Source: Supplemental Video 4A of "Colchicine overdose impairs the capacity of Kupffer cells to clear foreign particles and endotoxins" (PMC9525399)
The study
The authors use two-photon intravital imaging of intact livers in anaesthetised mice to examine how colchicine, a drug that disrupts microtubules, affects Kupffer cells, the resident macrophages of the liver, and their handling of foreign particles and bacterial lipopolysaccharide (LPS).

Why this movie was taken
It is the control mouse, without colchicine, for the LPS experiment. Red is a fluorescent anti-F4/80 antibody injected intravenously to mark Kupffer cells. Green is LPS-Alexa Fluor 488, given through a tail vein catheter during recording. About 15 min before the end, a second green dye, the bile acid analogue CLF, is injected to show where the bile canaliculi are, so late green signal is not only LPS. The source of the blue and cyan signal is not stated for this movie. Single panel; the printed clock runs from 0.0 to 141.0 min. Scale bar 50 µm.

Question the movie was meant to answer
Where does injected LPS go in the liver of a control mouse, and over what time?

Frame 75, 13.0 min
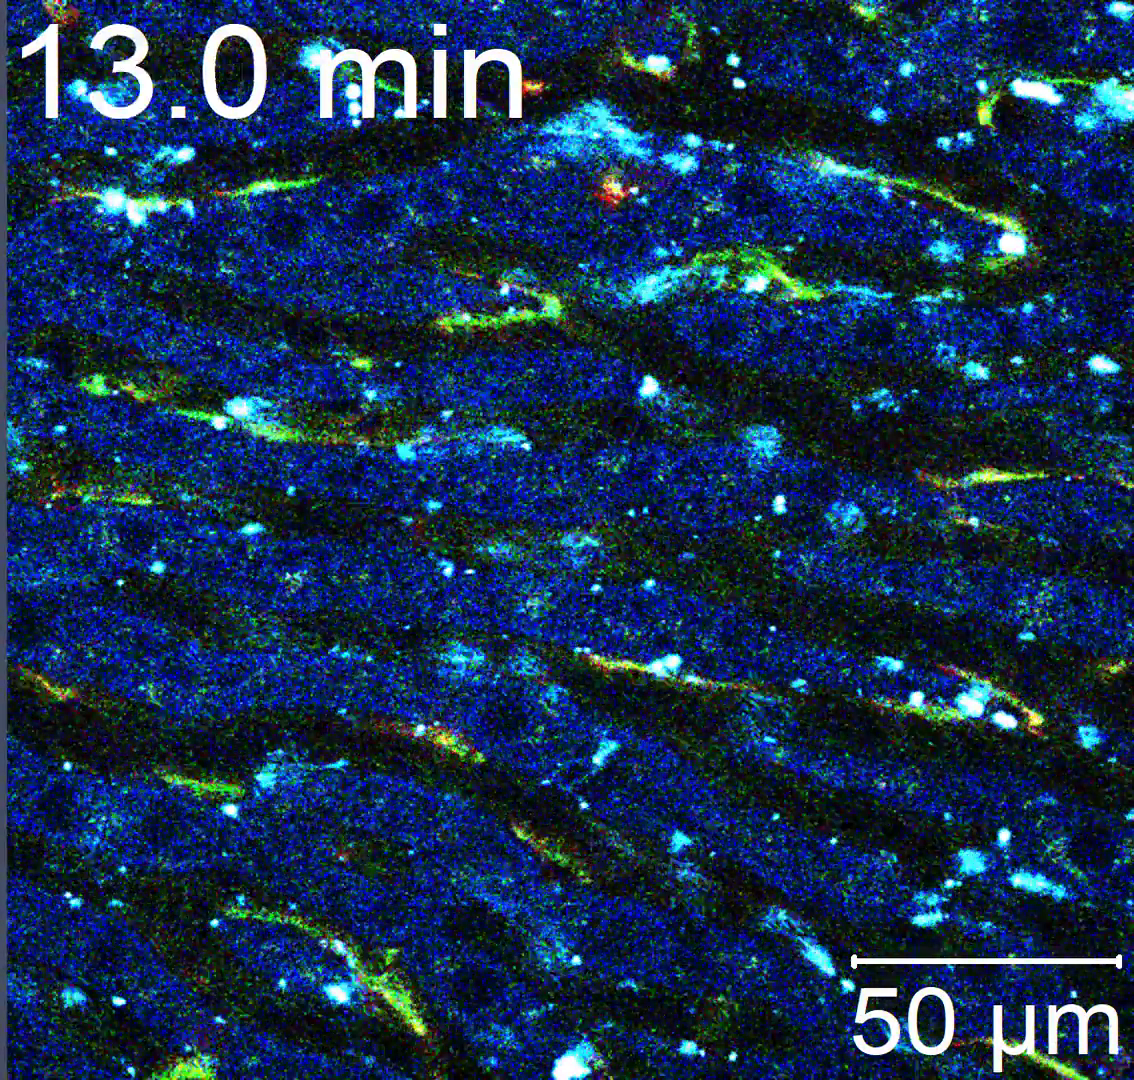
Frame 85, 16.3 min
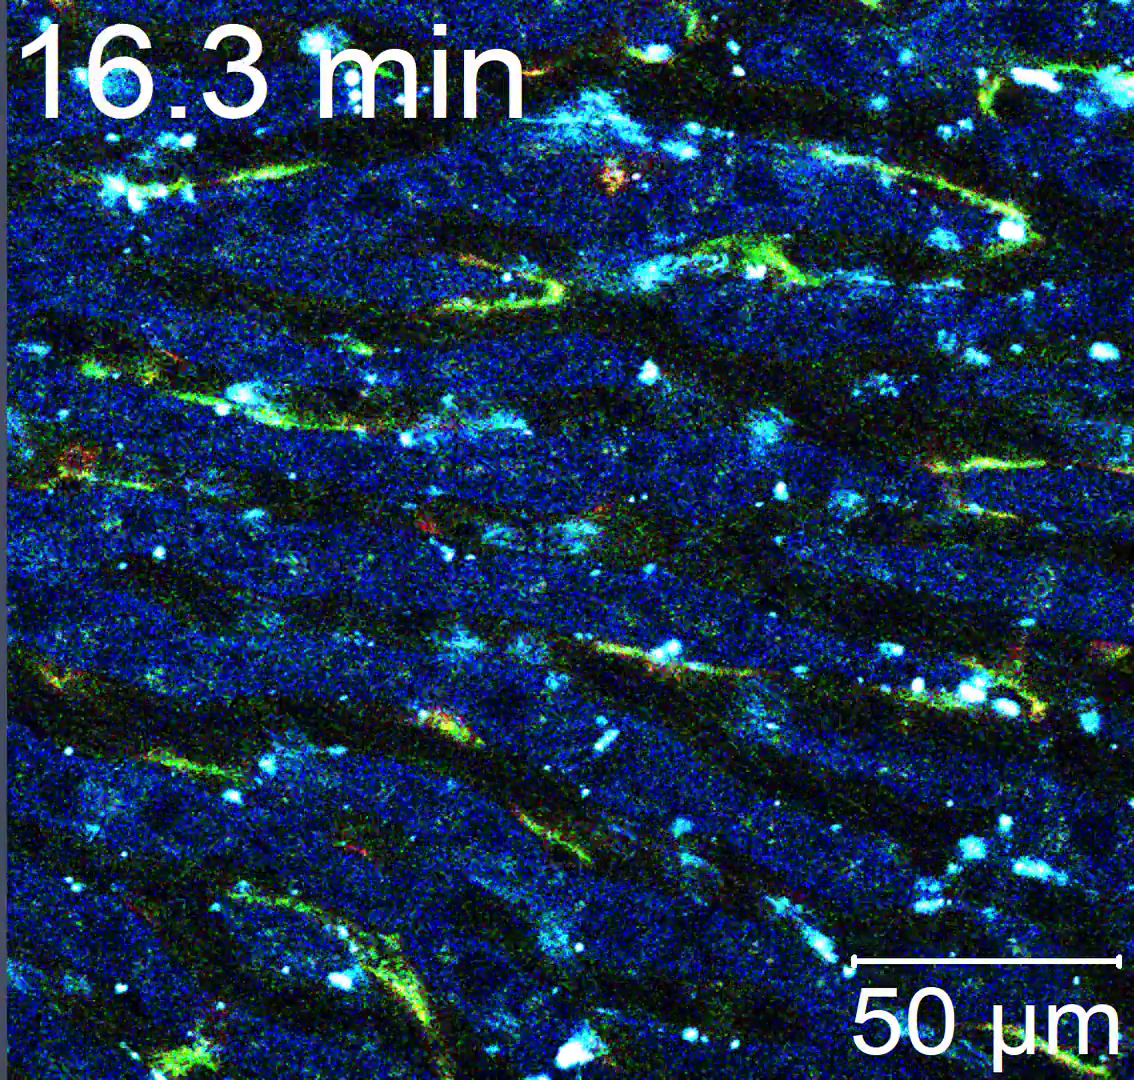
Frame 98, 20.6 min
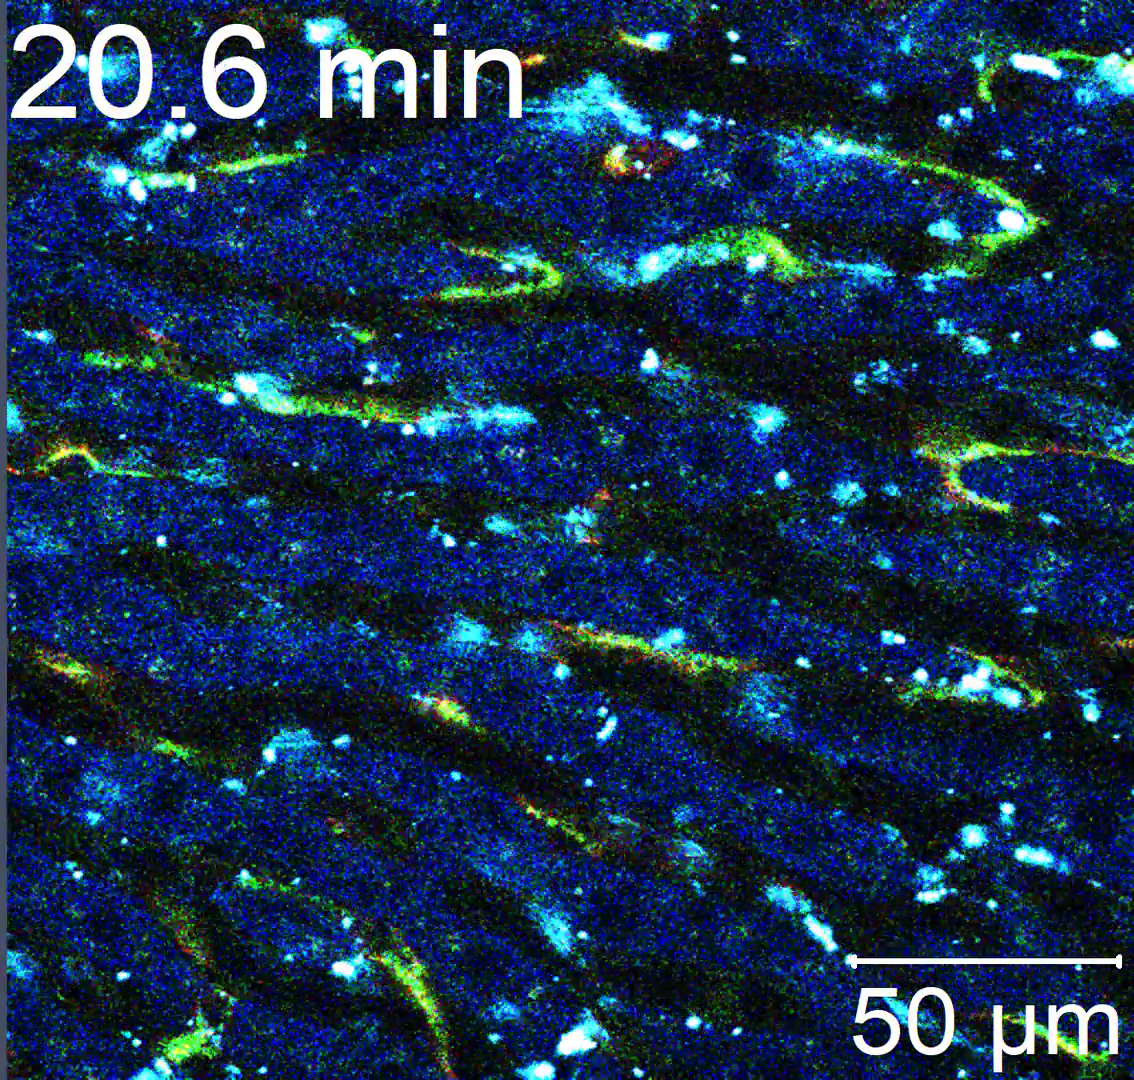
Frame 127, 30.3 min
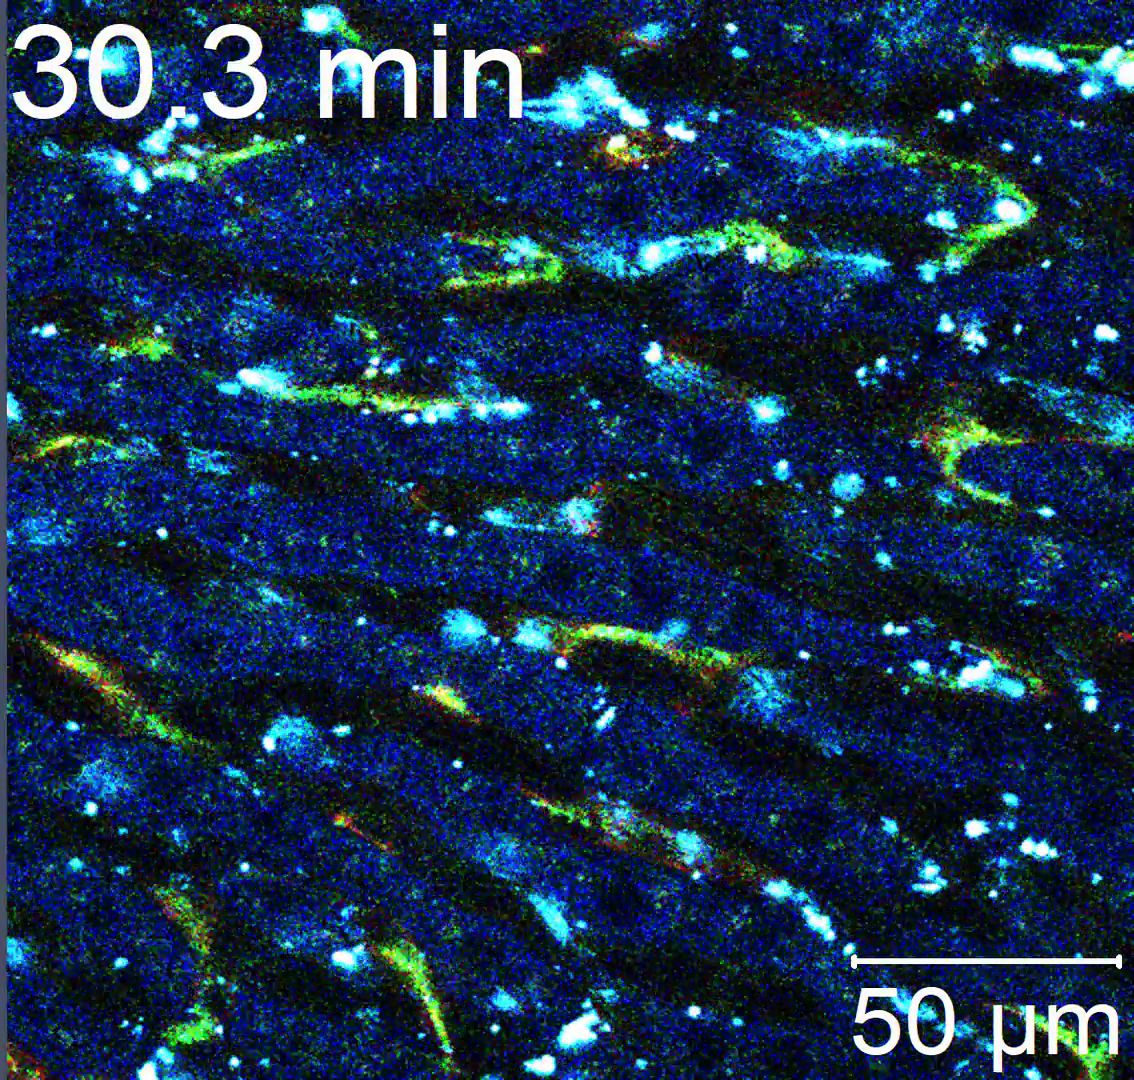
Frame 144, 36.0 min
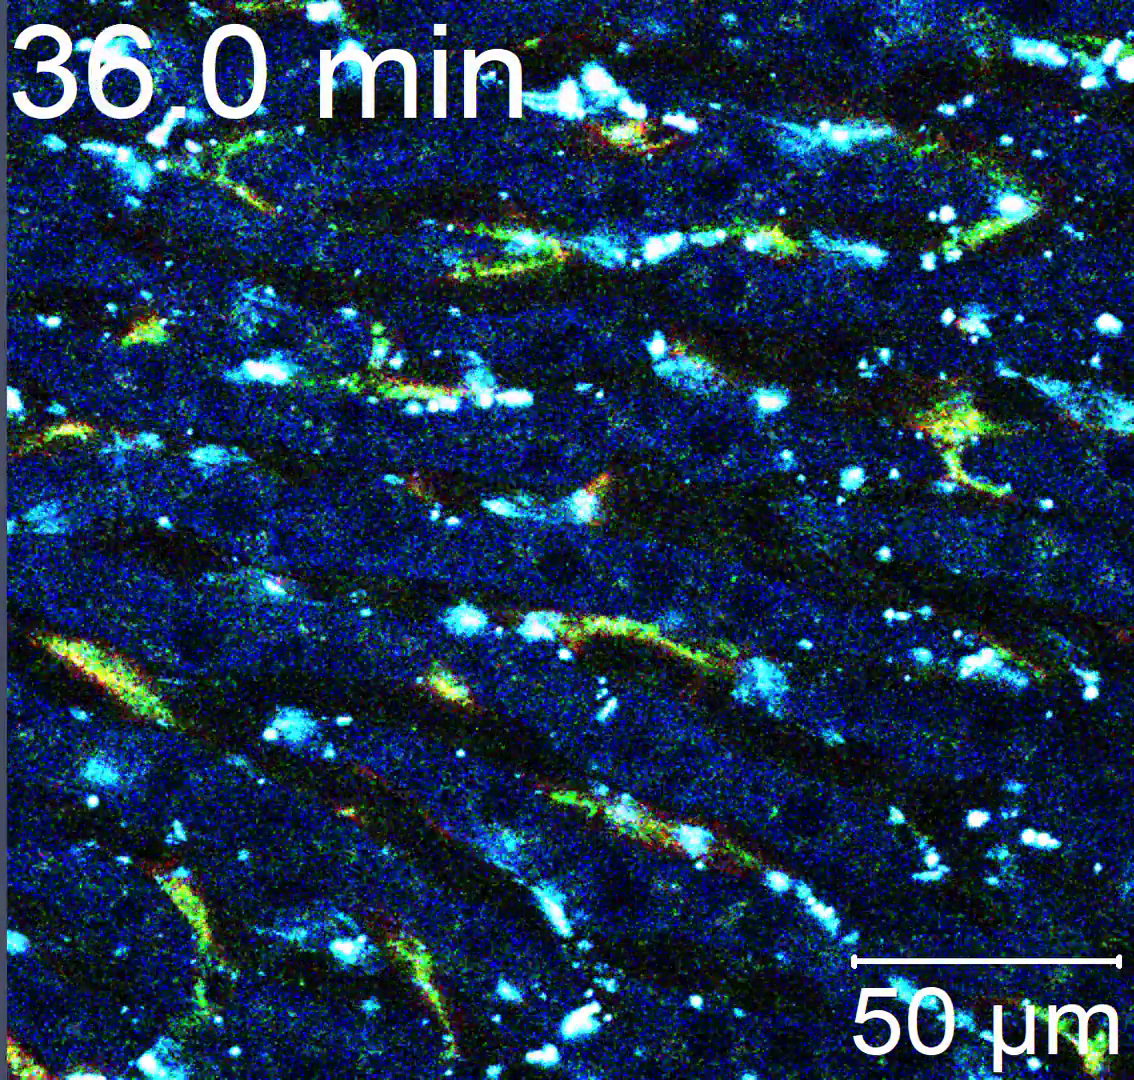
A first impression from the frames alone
LPS and F4/80 start overlapped on Kupffer cells and later separate into neighbouring zones. Seen: at about 6-15 min many profiles carry both labels along the same line. By about 51-60 min the middle-right cell shows LPS-rich dashes with F4/80 at the margin and between them. The cell left of centre keeps an F4/80-rich end and an LPS-rich end from about 69 to 119 min. Fading of F4/80 alone would dim it everywhere and would not leave F4/80-rich parts with little LPS. Inference: LPS may have moved from the surface into endosomes in the cell body while antibody stays on membrane and processes. This could separate surface binding from internalisation, which the notes left unresolved.

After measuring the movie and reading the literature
Toxin and surface marker drift apart in Kupffer cells
In one control mouse, injected bacterial LPS and a surface-marker antibody first lie together on liver macrophages and match less well an hour later, but whether the LPS moved inside the cells or the cells themselves changed cannot be told from this movie.

What is untested comes first. No membrane or endosome marker, surface quencher or second control mouse is available, so the cause cannot be decided. The one test of direction went against the reader: LPS does not become more central in the cells (core enrichment up in 2 of 16).

What is seen is a loss of match. In this control movie, red F4/80 and green LPS in Kupffer-cell territories correlate near 0.9 until about 28 min (frame 120), then less: 0.90 to 0.67, 16 of 17 down. Defining territories on late frames gives the same result, 16 of 17, and so does using only positions that are F4/80-positive early and late, 10 of 11. Blur, removal of green puncta, F4/80-bright pixels and a simulated fade do not explain it. Channel offset is a fraction of a pixel.

Depth is a serious worry because the tissue drifts. Yet the match is still high during much of the shift and does not recover when the plane returns, and 9 of 9 well-matched territories fall. The showcase two-tone cell is different: its LPS-poor tail is there at 6-13 min, vanishes with the plane shift and returns with it. It did not develop late. LPS also lies within an F4/80 rim from the start, so some was probably internal within minutes, as the paper says.

In the one colchicine movie the labels do not separate, 3 of 8 down. This fits a need for microtubules but does not show it. Those cells are round and without protrusions, and their F4/80 masks overlap far more over time (0.45 against 0.11 in control). LPS puncta outside F4/80 also triple in control and barely rise under colchicine. Motility and endothelial LPS could therefore give the same contrast, though the fall is not larger in territories that overlap less.

I put retention of LPS in compartments apart from F4/80 membrane at 40%, motility and new geometry at 30%, endothelial LPS at 15%. The paper and Fig. 7 give LPS intensity in one cell per arm, not its place relative to F4/80. Macrophage LPS endocytosis is well known. In a limited search I found no report of this late separation in vivo. It is a modest new case of a known kind.

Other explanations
1. Motility, new processes, depth change or cell exchange, about 30%. For: early/late mask overlap 0.11 in control against 0.45 in colchicine; mask area halves (2012 to 964 px); colchicine cells are round without protrusions (Fig. 4), so this predicts the same contrast between arms. Registration error also lowers overlap. Against: the fall is not larger where overlap is lower (Spearman -0.05, p 0.83; higher-overlap half 10 of 10 down), and persists in same-position F4/80 pixels, 10 of 11. Same position is not proof of the same cell part.
2. LPS in adjoining endothelium added to the profiles, about 15%. For: the paper reports slow endothelial uptake; puncta outside F4/80 triple in control and barely rise in colchicine, so colchicine is not a clean control for this. Against: persists without puncta (16 of 18) and in F4/80-bright pixels (15 of 17).
3. Plane change alone, about 10% for the population; best account of the two-tone cell's ends. Against: r still 0.89-0.90 through frame 120, during a large shift, and no recovery when the plane returns; 9 of 9 plane-matched fall.
4. Fading, noise, chromatic offset, autofluorescence, clipping or early selection, about 5%. Against: checks.

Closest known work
PMC9525399 (source, passages opened) is nearest: same movie, LPS entry into Kupffer cytoplasm, F4/80 mainly at the surface. Left as new: the later fall in LPS-F4/80 match in control and its absence in the colchicine movie.
PMC7904555 (review, passages opened): TLR4, CD14 and LPS internalise in macrophages and reach endosomes and lysosomes; Kupffer cells internalise and inactivate LPS. The passages read have no live in vivo separation from a surface marker.
PMC5048169 (passages opened): intravital two-photon of anti-F4/80-labelled Kupffer cells engulfing B cells; same labelling, other cargo.
PMC13398632, PMC12116916, PMC7527534: seen only as search results, not opened.

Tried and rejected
First correlation used all red-or-green objects and gave a dip then recovery (0.87, about 0.6, 0.8+); it mixes in endothelial puncta and droplets, so I used F4/80-defined territories. First registration run returned nothing and was redone. Core/rim test went against inward movement. G variation alone in F4/80-bright pixels rises weakly in plane-matched territories (p 0.10). Fade simulation in colchicine gave 0.61 against 0.73 unfaded, so that null is clean only for control. Body/tip ratios of the middle-right cell failed in frames 301-340. Mask overlap and outside puncta went against a clean colchicine comparison. Territories in one mouse are not independent, so p values describe these movies only.

